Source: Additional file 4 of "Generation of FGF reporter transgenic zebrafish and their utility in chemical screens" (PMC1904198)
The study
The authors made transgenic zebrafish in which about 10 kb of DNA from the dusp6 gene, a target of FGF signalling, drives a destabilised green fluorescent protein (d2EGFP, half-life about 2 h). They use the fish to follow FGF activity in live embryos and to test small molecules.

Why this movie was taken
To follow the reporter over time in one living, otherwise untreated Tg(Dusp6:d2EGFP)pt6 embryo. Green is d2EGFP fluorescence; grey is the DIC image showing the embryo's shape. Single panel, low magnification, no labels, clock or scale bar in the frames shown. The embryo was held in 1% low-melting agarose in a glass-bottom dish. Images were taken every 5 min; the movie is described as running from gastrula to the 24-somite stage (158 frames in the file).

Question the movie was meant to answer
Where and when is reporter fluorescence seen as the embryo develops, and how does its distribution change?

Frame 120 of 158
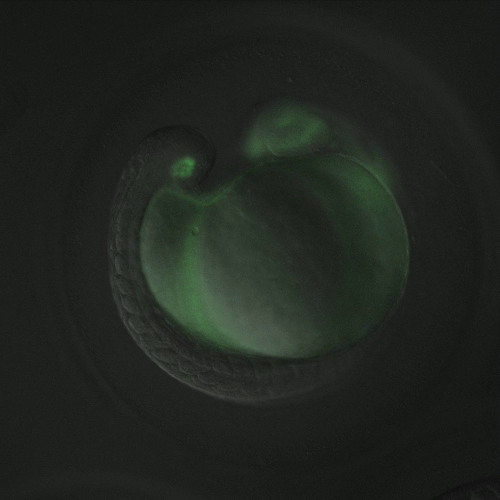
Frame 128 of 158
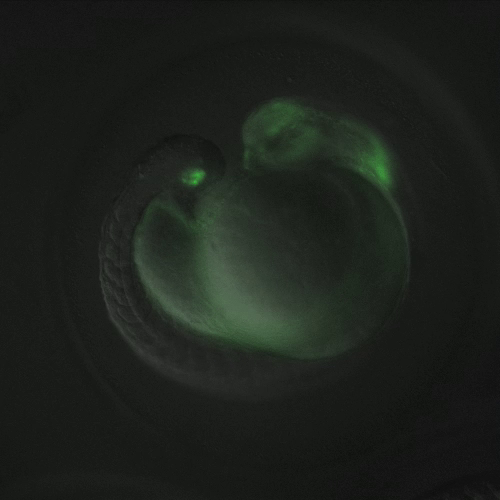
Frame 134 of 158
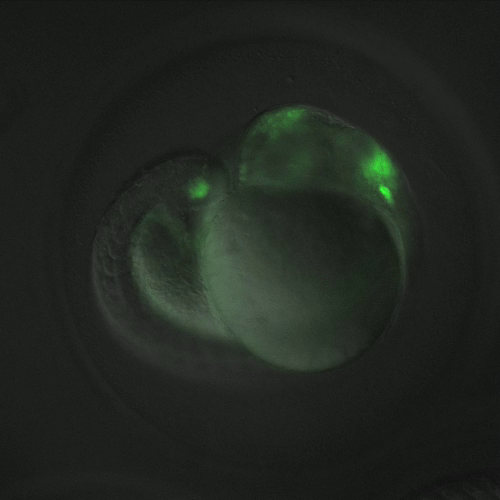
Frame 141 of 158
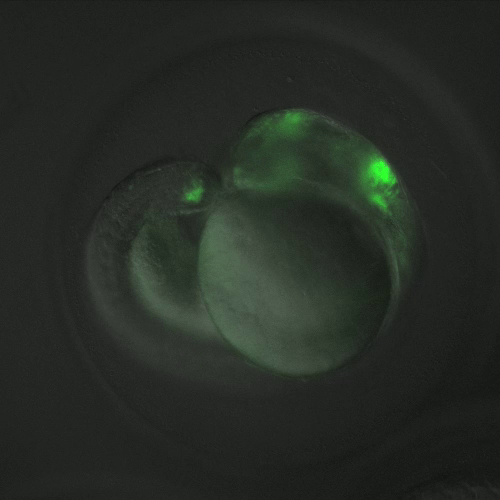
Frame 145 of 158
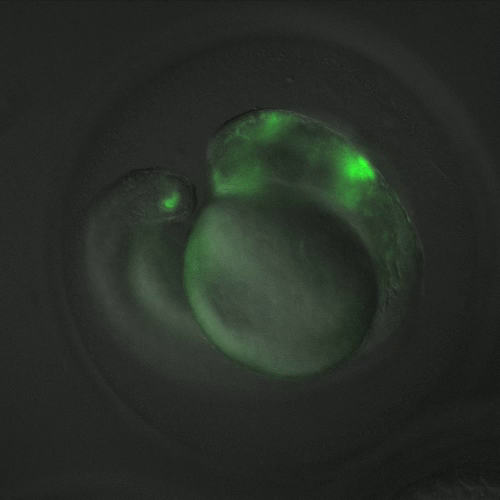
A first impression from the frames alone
Cells of the collapsed vesicle remain the brightest tail group, and separate specks appear next to them. The ring shrinks to a compact cluster (117-120), which stays bright for about two hours while carried by the tail. From about 134-141 small reporter-positive specks lie beside it. Vesicle cells are known to become migratory after collapse. Persistence for about one d2EGFP half-life hints at continuing response, but packing could mask decay. The specks being departing cells is inference, since the embryo was turning.

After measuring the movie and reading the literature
Collapsed tail vesicle stays bright, specks beside it
After the small fluid-filled vesicle in the fish tail collapses, its cells stay bright for about two hours in one embryo and small bright spots are seen beside them, as the authors already reported and pictured.

Two tests that the interpretation needs could not be run on these files: labelling the lining cells before collapse, and blocking FGF receptors at collapse. No cell was followed out of the ring. What follows rests on one embryo seen in two files.

Kupffer's vesicle is a short-lived fluid-filled ball in the tail that helps set left and right. In this FGF-reporter embryo its lining glows as a ring. Between frames 115 and 123 the dark centre closes and a solid cluster remains, the brightest group in the tail while the tail carries it along.

After removing the DIC image, the cluster sum at frame 144 is 1.08-1.50 times that at frame 118, over nine choices of aperture and background. A protein with a two-hour half-life and no replacement should fall to 0.47. The yolk also brightens; divided by yolk, the ratio is 0.79. So the cluster dims less than pure decay predicts, but a real rise is not supported. From 134 to 146, across the second turn, the ratio is 0.67-0.88, which does not exclude pure decay at 0.71. Depth, protein maturation, packing and display response are uncontrolled. Continued production is plausible, not shown.

The specks are fluorescent: in the GFP-only file they stand 9 to 27 noise units out of the tissue, well above matched empty windows. They are visible from about main frame 128-131, earlier than the reader said. They first appear while the embryo turns. The gap to the cluster centre grows from 17.7 to 25.8 pixels, but the speck stays almost still in the image while the cluster moves away, and from S3 frame 113 to 123 its distance to the bright edge grows only from 12.6 to 14.0 pixels. So departure during the movie is not demonstrated. Cells loosening from the cluster remain the best identity, because the specks form a column joined to it and its edge becomes ragged; dorsal neurons or other tail bud cells remain possible.

A second recording in another orientation, Additional file 2, shows collapse, a bright cluster and a short strand, but no separate specks, and ends about 30 minutes after the lumen fills.

The source paper already says this: the reporter persists after collapse while the cells migrate towards the tail bud, and is lost by 26 somites. Figure 2L' shows the cluster with a speckled trail at 20 somites. A 2025 study describes the same collapse, dispersal and posterior movement with other reporters. Only a rough brightness curve is added.

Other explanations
1. The specks were already there and the turn exposed them, about 60% for their sudden onset. For: first seen at S3 111, within the turn at 109-112, and little outward movement afterwards. Against: contrast grows from 12.5 to 30.5 by 123, though focus could do that. Compatible with their being vesicle cells.
2. Other reporter-positive cells, such as dorsal spinal neurons or non-vesicle tail bud cells, about 25%. For: a row of dorsal specks runs along the trunk in the same frames, Figure 2M labels such cells as neurons at 24 hpf, and a sox17-positive non-vesicle group behind the vesicle is known. Against: the specks form a column joined to the cluster, as in Figure 2L'.
3. DIC texture or compression, under 3%: excluded by the GFP-only file.
4. Brightness held up by packing, depth, or maturation of protein made before collapse rather than new production, about 40%. For: the unnormalised sum rises with the yolk signal. Against: a background-subtracted sum, not only the peak, is held up, and is 0.79 even after yolk division.

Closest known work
PMC1904198 (passages and Figures 1-4 opened): the same embryo and the same statement; nothing biological is left as new, only a rough uncalibrated brightness curve.
PMC12211557 (passages opened): in sox17:EGFP and dand5:EGFP embryos the cells become migratory after collapse, dissipate from the main cluster in a sprouting pattern, and the cluster moves towards the tail tip. Same events, other reporters; no FGF readout in these cells after collapse in the passages read.
PMC9869157 (passages opened): a non-vesicle sox17:GFP tail bud group near the vesicle goes mainly to somites; a rival identity for specks.
Ikeda et al. 2022, 'Reemployment of Kupffer's vesicle cells into axial and paraxial mesoderm via transdifferentiation', seen only as a citation in a check, not opened.

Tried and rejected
My first reading that the leading speck moves outward was withdrawn: its image position is nearly fixed and the cluster centroid moves instead. My first reading that S2 repeats the long persistence was withdrawn: it ends too soon. A true rise in reporter was withdrawn: it vanishes on yolk division. S3 intensities were not used for decay because of clipping. The first S3 frames of the track locked on the yolk edge and main frame 148 caught head and yolk; both discarded. S2 sums before frame 114 vary from 17,567 to 23,762 beside bright yolk and were not used. Image correlation gave scattered offsets between S3 and main; the turns gave +17, with cluster positions agreeing to about a pixel in most frames. First alignment script failed on a library argument.

